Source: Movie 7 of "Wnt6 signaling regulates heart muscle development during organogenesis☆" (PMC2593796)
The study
The authors raise or lower Wnt6 in Xenopus embryos, using morpholino antisense oligonucleotides to block its translation and heat-shock transgenes to overexpress it, and examine the heart and the expression of heart genes.

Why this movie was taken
It belongs to a set of live recordings of the heart area in embryos injected with a control morpholino or with one of two Wnt6 morpholinos of different sequence (MO2, MO3). This one is a stage 42 embryo injected with Wnt6 MO2, anterior to the left. It is a single view of the intact embryo in colour, with no fluorescent marker or stain described. The dose for this embryo, the frame interval and the scale are not stated. No clock or labels are visible in the two frames supplied, and the exact position of the heart is not marked. The file was matched by its number, caption and orientation.

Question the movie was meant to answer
What does the heart area look like in this embryo, and what movement, if any, occurs there over time?

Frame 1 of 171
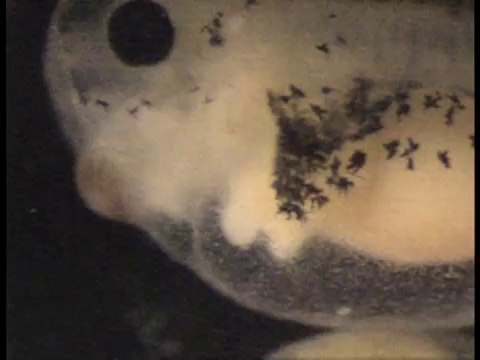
This is the head and anterior trunk of a stage 42 tadpole, when the heart normally beats as a looped organ with a ventricle, an outflow tract and an atrial chamber that is not yet divided by a septum (septation comes at stages 44–45, PMC5715680). It lies ventrally, behind the cement gland and in front of the liver and yolky gut. Cardiomyocytes contract in sequence, driven by calcium-triggered actin–myosin sliding, and push blood toward the gill arches. In other work, Wnt6 from the epidermis patterns the adjacent heart mesoderm, so that thin pericardium forms nearest the source and heart muscle further inside (PMC9363125). Blocking Wnt6 translation asks whether this ligand limits how much heart muscle forms, and whether the resulting heart works.

Here the embryo has a pigmented eye, cement gland, branched melanophores and a yolk-laden gut, so the body plan is broadly in place. The ventral body wall, however, bulges away from the viscera around a large translucent space, which suggests oedema. Such fluid build-up often accompanies poor circulation, but kidney or osmotic defects can also cause it. Two pale, opaque lobes hang into the space just in front of the gut. They could include heart tissue or be liver and foregut, and without a muscle marker their identity is uncertain. Fine specks in the fluid may be loose cells, though image noise could contribute. A single frame cannot show whether anything beats.

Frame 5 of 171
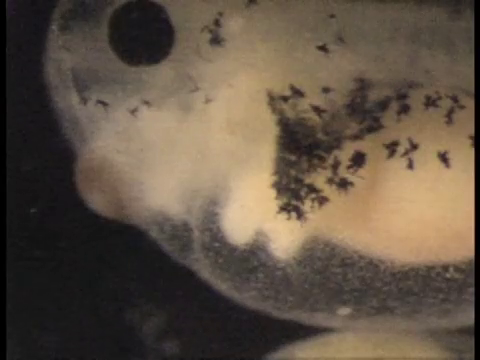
The anterior lobe makes a quick, small movement that looks like a contraction. Its hind margin, facing the notch, moves forward and up while its front margin shifts slightly forward, so the lobe swings toward the head and narrows by about a tenth near its tip. Both margins move together, and the hind one moves further, so the tissue is probably shortening as well as being displaced. The lobe lies where the heart is expected, in front of the gut and behind the throat, so cardiomyocytes shortening in its wall are the likeliest motor, though a hidden heart tugging on liver or foregut would also move it. One excursion cannot yet show a rhythm.

The rear lobe, the thin strand crossing the fluid ahead and the swollen ventral wall do not follow, so this is a local movement and not a twitch of the body. The fluid's specks show no surge, and the oedema is unchanged, as expected for fluid that builds up over hours.

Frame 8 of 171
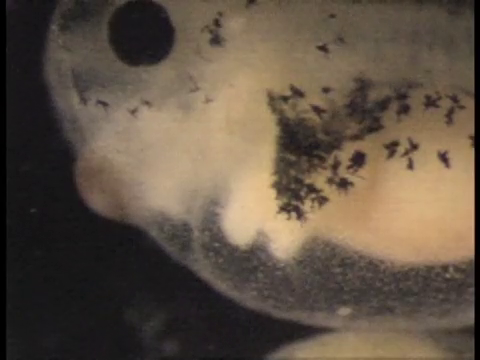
The anterior lobe reaches the end of its forward swing and starts back: its hind margin stays forward briefly, then moves toward the notch again and the lobe widens. In a heart this would be relaxation, as calcium is pumped back into stores, actin and myosin let go, and the wall recoils or refills. The quick out-and-back path fits muscle better than a slow tissue shift, and the movement is confined to this lobe.

The strand from the throat floor to the ventral body wall and the wall itself are not tugged, so the force does not reach them measurably. A bright speck just in front of the moving lobe keeps its place and brightness, so it is a real particle or cell. It is probably attached to the skin or a membrane, or sits in fluid that such a small movement does not stir. Because this fluid lies outside the vessels, still specks do not rule out blood flow elsewhere.

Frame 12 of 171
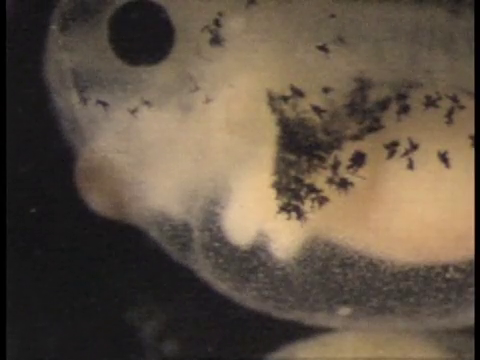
The anterior lobe completes its return and settles. Its hind margin is back beside the notch by the start of this interval's second half, the lobe is at its full width, and it then stays still, as a relaxed heart does between beats. The out-and-back movement has therefore taken only a handful of frames, and the tissue ends as it began, which argues for an elastic, muscle-driven cycle.

The swing remains local. The strand ahead of the lobes neither shortens nor slackens, and the melanophores over the front of the gut hold their positions, so no pulse is passing from the viscera to the overlying skin. The fluid shows no directed stream, and its brighter specks stay in place; the rest of its fine grain only flickers. The oedema is unchanged. A movement this small could come from a heart that pumps weakly, but the volume it moves cannot be read from one lobe's outline.

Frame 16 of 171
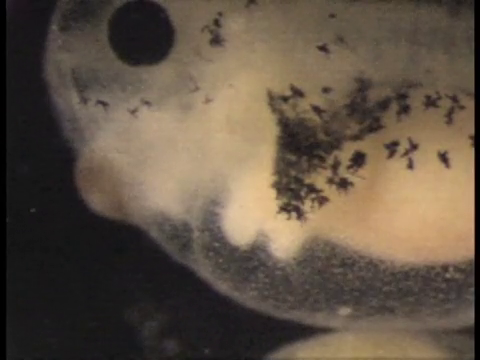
The anterior lobe is in its relaxed phase: it keeps nearly its full width, with the hind margin only just beginning to creep forward by the end of the interval. In a beating heart this pause is when the chamber refills and pacemaker cells depolarise toward their next threshold. Whether this lobe is repeating a cycle needs a second swing.

The rest of the embryo is quiet. The eye, cement gland and melanophores hold their positions, so the trunk and jaw muscles are not twitching, and no body movement explains the lobe's earlier swing. The tadpole may be resting or anaesthetised, but reduced movement can also be part of this phenotype: companion recordings of Wnt6 MO2 embryos report no swimming after a physical stimulus. Anaesthesia is not mentioned here, and a deep dose could also slow or weaken a heart, so control embryos filmed the same way are the right comparison.

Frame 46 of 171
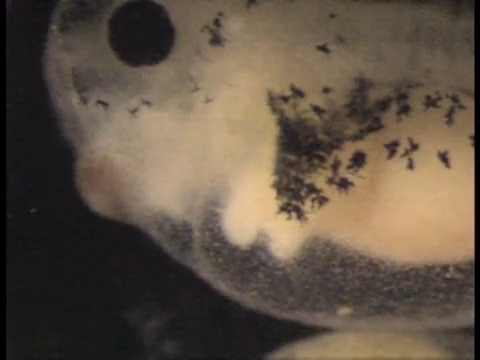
The anterior lobe is beating: it swings forward and narrows twice more, near frames 21 and 37, and relaxes fully in between. With the first swing near frame 6, the beats are 15–16 frames apart. Shown at 30 frames per second, which the almost exact repeat of every sixth frame suggests for converted 25-per-second video, this is about half a second per beat, or roughly 115 per minute. Pacemaker cells firing regularly and spreading excitation to contractile muscle would give such a rhythm; gut peristalsis is much slower, and a twitch of body muscle would not recur so evenly.

Each beat narrows the lobe by only about 8–10% near its tip, and neither the strand nor the swollen body wall is tugged. The brighter specks nearby also stay in place. The oedema and viscera are unchanged. The rhythm shows that excitation and contraction work, but it does not show how much heart muscle formed: even abundant cardiomyocytes could pump poorly if the chambers were misshapen. Muscle markers would tell.

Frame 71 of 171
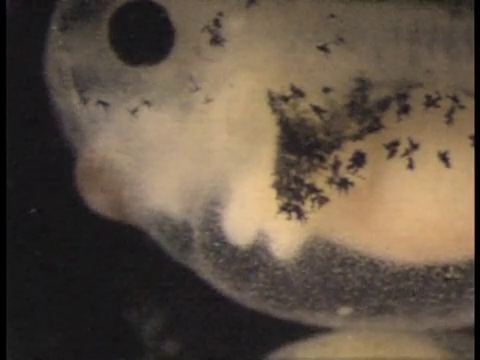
The anterior lobe keeps its rhythm, with two more forward swings near frames 52 and 68 at the same 15–16 frame spacing and much the same size. The movement is greatest along the free lower tip and hind margin and fades upward toward the throat floor, as it would in a heart tube anchored at its upper end with its free part swinging on each contraction. The rear lobe barely follows, so it is probably separate tissue, such as liver or foregut.

The regular beat does not mean a good circulation, and the intact viscera do not prove one. In other work, Xenopus tropicalis tadpoles with hearts that never contract survive to feeding stages on oxygen that diffuses in, and develop cardiac oedema by stage 43 (PMC2786259). The tissue here could therefore look healthy, with the same swelling, whether this heart pumps a little or almost nothing. The larger spot at the ventral wall and the specks near the lobe stay in place, so the beat moves neither the wall nor the nearby fluid visibly.

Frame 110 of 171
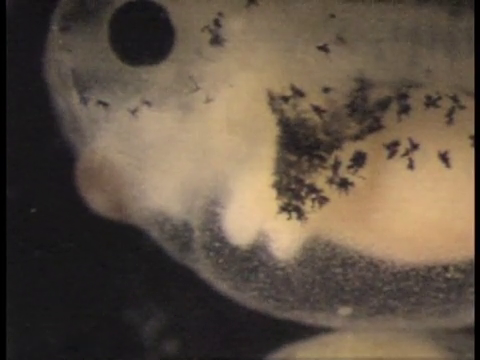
The anterior lobe goes on beating, with contractions near frames 83 and 99 and no skipped beat. The rhythm comes with very little change inside the lobe: its margins move, but its even, opaque body neither darkens nor pales as a thin-walled chamber filled with blood might. In the companion control recording, the heart shows a chamber that visibly darkens and pales with every beat. Here the wall may be thick, the lumen small or the blood scarce, or yolk-rich tissue may hide the chamber.

The lobe's own narrowing, about 8–9% near the tip, makes heart muscle the better reading of it than liver or foregut being tugged, though that is not excluded. The rear lobe, strand and ventral wall do not beat visibly. The oedema, gut and melanophores are unchanged, so the embryo is not visibly deteriorating during the recording, and the small speck before the anterior lobe holds its place while the tissue beside it swings.

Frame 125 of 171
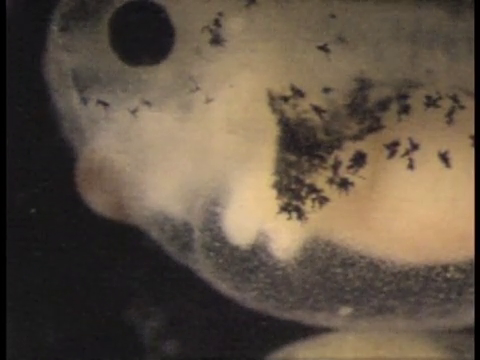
The anterior lobe beats once in this interval, swinging forward and narrowing near frame 115, again about 16 frames after the last beat, and then rests at full width. Its front and hind margins move together, with no obvious wave from one end to the other. A looped heart would normally contract in sequence, inflow chamber before ventricle, but one small lobe at this resolution cannot show whether that order is lost or just unresolved.

The tissue between the throat floor and the lobe stays as before. The strand keeps its contrast and its attachments, and the faint pale band that curves from its upper end along the front of the fluid space is a standing feature. Neither moves with the beat. They could be part of the stretched lining around the heart or of the body wall; if they are pericardium, its failure to follow the lobe would mean that the two are widely separated by fluid. That is a guess, since no marker labels them. The ventral wall and oedema are unchanged.

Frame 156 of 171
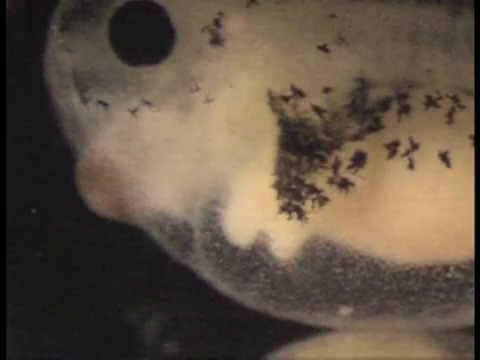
The anterior lobe contracts twice more, near frames 130 and 145, about 15 frames apart. The spacing and size have hardly changed since the first beats, so the pacemaker is steady and the muscle is not visibly tiring. The rear lobe, the swollen ventral wall and the strand with its pale band keep their shape, and the cavity's specks show no coordinated flow.

The steady beat narrows down what may be wrong. Cells that set the rhythm, the spread of excitation and the contractile machinery must all work to some degree. What looks weak is the effect: narrowing of about 8% near the tip and no visible filling. The muscle may be scant, or plentiful but arranged in a thick or misshapen wall with little lumen. If Wnt6 normally restrains heart-muscle formation, its loss could produce excess muscle that still pumps poorly, so a weak beat need not mean missing muscle.

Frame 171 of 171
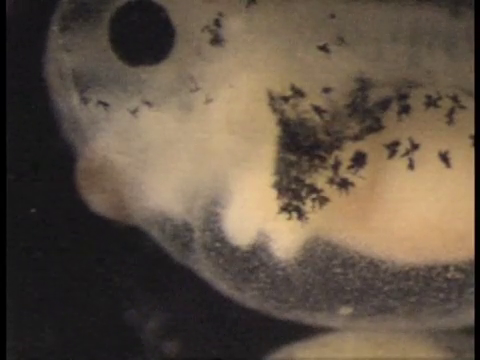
The anterior lobe beats once more, near frame 160, and is relaxed as the recording ends. It has made eleven small contractions over the 171 frames, nearly evenly spaced. At 30 frames per second the movie lasts about six seconds, so the rate is roughly 115 per minute. The companion control heart beats slightly faster, near 135 on the same assumption, and moves over a far larger area.

The most likely reading is a heart with a working pacemaker but an abnormal shape and a small stroke. The strand, the fixed spot on the ventral wall and the fluid do not pulse, and the oedema is unchanged; poor pumping may have caused the swelling, but nothing here measures blood flow. One embryo cannot tie the defect to Wnt6: that needs the control morpholino, agreement with MO3 and preferably rescue. Whether cardiac muscle is reduced, or abundant but badly shaped, remains a question for muscle markers and sections.

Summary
The anterior lobe beneath the throat beats regularly but weakly. It contracts 11 times, near frames 6, 21, 37, 52, 68, 83, 99, 115, 130, 145 and 160. In each beat its hind margin moves forward and its front margin shifts forward a little, so the lobe swings toward the head and narrows by about 7–11% near its tip, then returns. Each excursion lasts about six or seven frames and recurs every 15–16. At 30 frames per second, which the near-repeat of every sixth frame suggests for converted 25-per-second video, that is roughly 115 beats per minute, but the true rate is not stated. In a heart, pacemaker cells trigger calcium waves that make cardiomyocytes shorten together and then relax. Such cycles would drive this motion, most likely in the lobe itself, though a hidden heart tugging on it is not excluded. The oedema, viscera and ventral wall do not visibly change from frame 1 to frame 171, and no directed flow appears.

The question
The movie answers this partly. The heart area has two pale, opaque lobes, a thin strand ahead of them and a fluid-swollen cavity (frames 1–171). Only the anterior lobe moves appreciably, in a small, steady rhythm. Video compression is an unlikely cause, because the motion is confined to this lobe's margins, while the eye, strand, melanophores and ventral wall show no such rhythm. In the companion control recording, the heart beats a little faster (about 135 per minute on the same assumption), over about five times the area at an unstated scale, and its chamber visibly darkens and pales. A second MO2 embryo beats at nearly the rate seen here, and one MO3 embryo with similar lobes hardly beats. The movie does not show chambers, pumped blood or the amount of heart muscle, and single embryos cannot assign the appearance to Wnt6 loss.

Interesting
First, the rhythm is nearly regular although the motion is slight. Pacemaking may be largely intact while contraction or chamber shape is poor. I am sure of the rhythm, but not of this cause. In other work, normal stage 46 ventricles shorten by about 13% and beat about 170 times per minute (PMC4836076), but stage, axis and conditions differ. Calcium imaging alongside high-speed video in MO2, MO3 and control embryos would test it.

Second, oedema coexists with a beat. Pumping may be inefficient, or the kidney may fail to clear water, since several Wnt ligands are expressed in and around the developing pronephros (PMC3197532). The swelling is clear, but its cause is a guess. Tracking blood cells and measuring clearance of injected fluorescent dextran would separate these.

Third, the moving lobe is opaque and shows no filling with blood. Because it narrows as it swings, it is more likely thick or misshapen heart muscle than liver or foregut pulled by a hidden heart. Confidence is moderate. A cardiac-actin reporter filmed live, then sections stained for cardiac troponin, would identify it and show whether muscle is reduced or excessive.

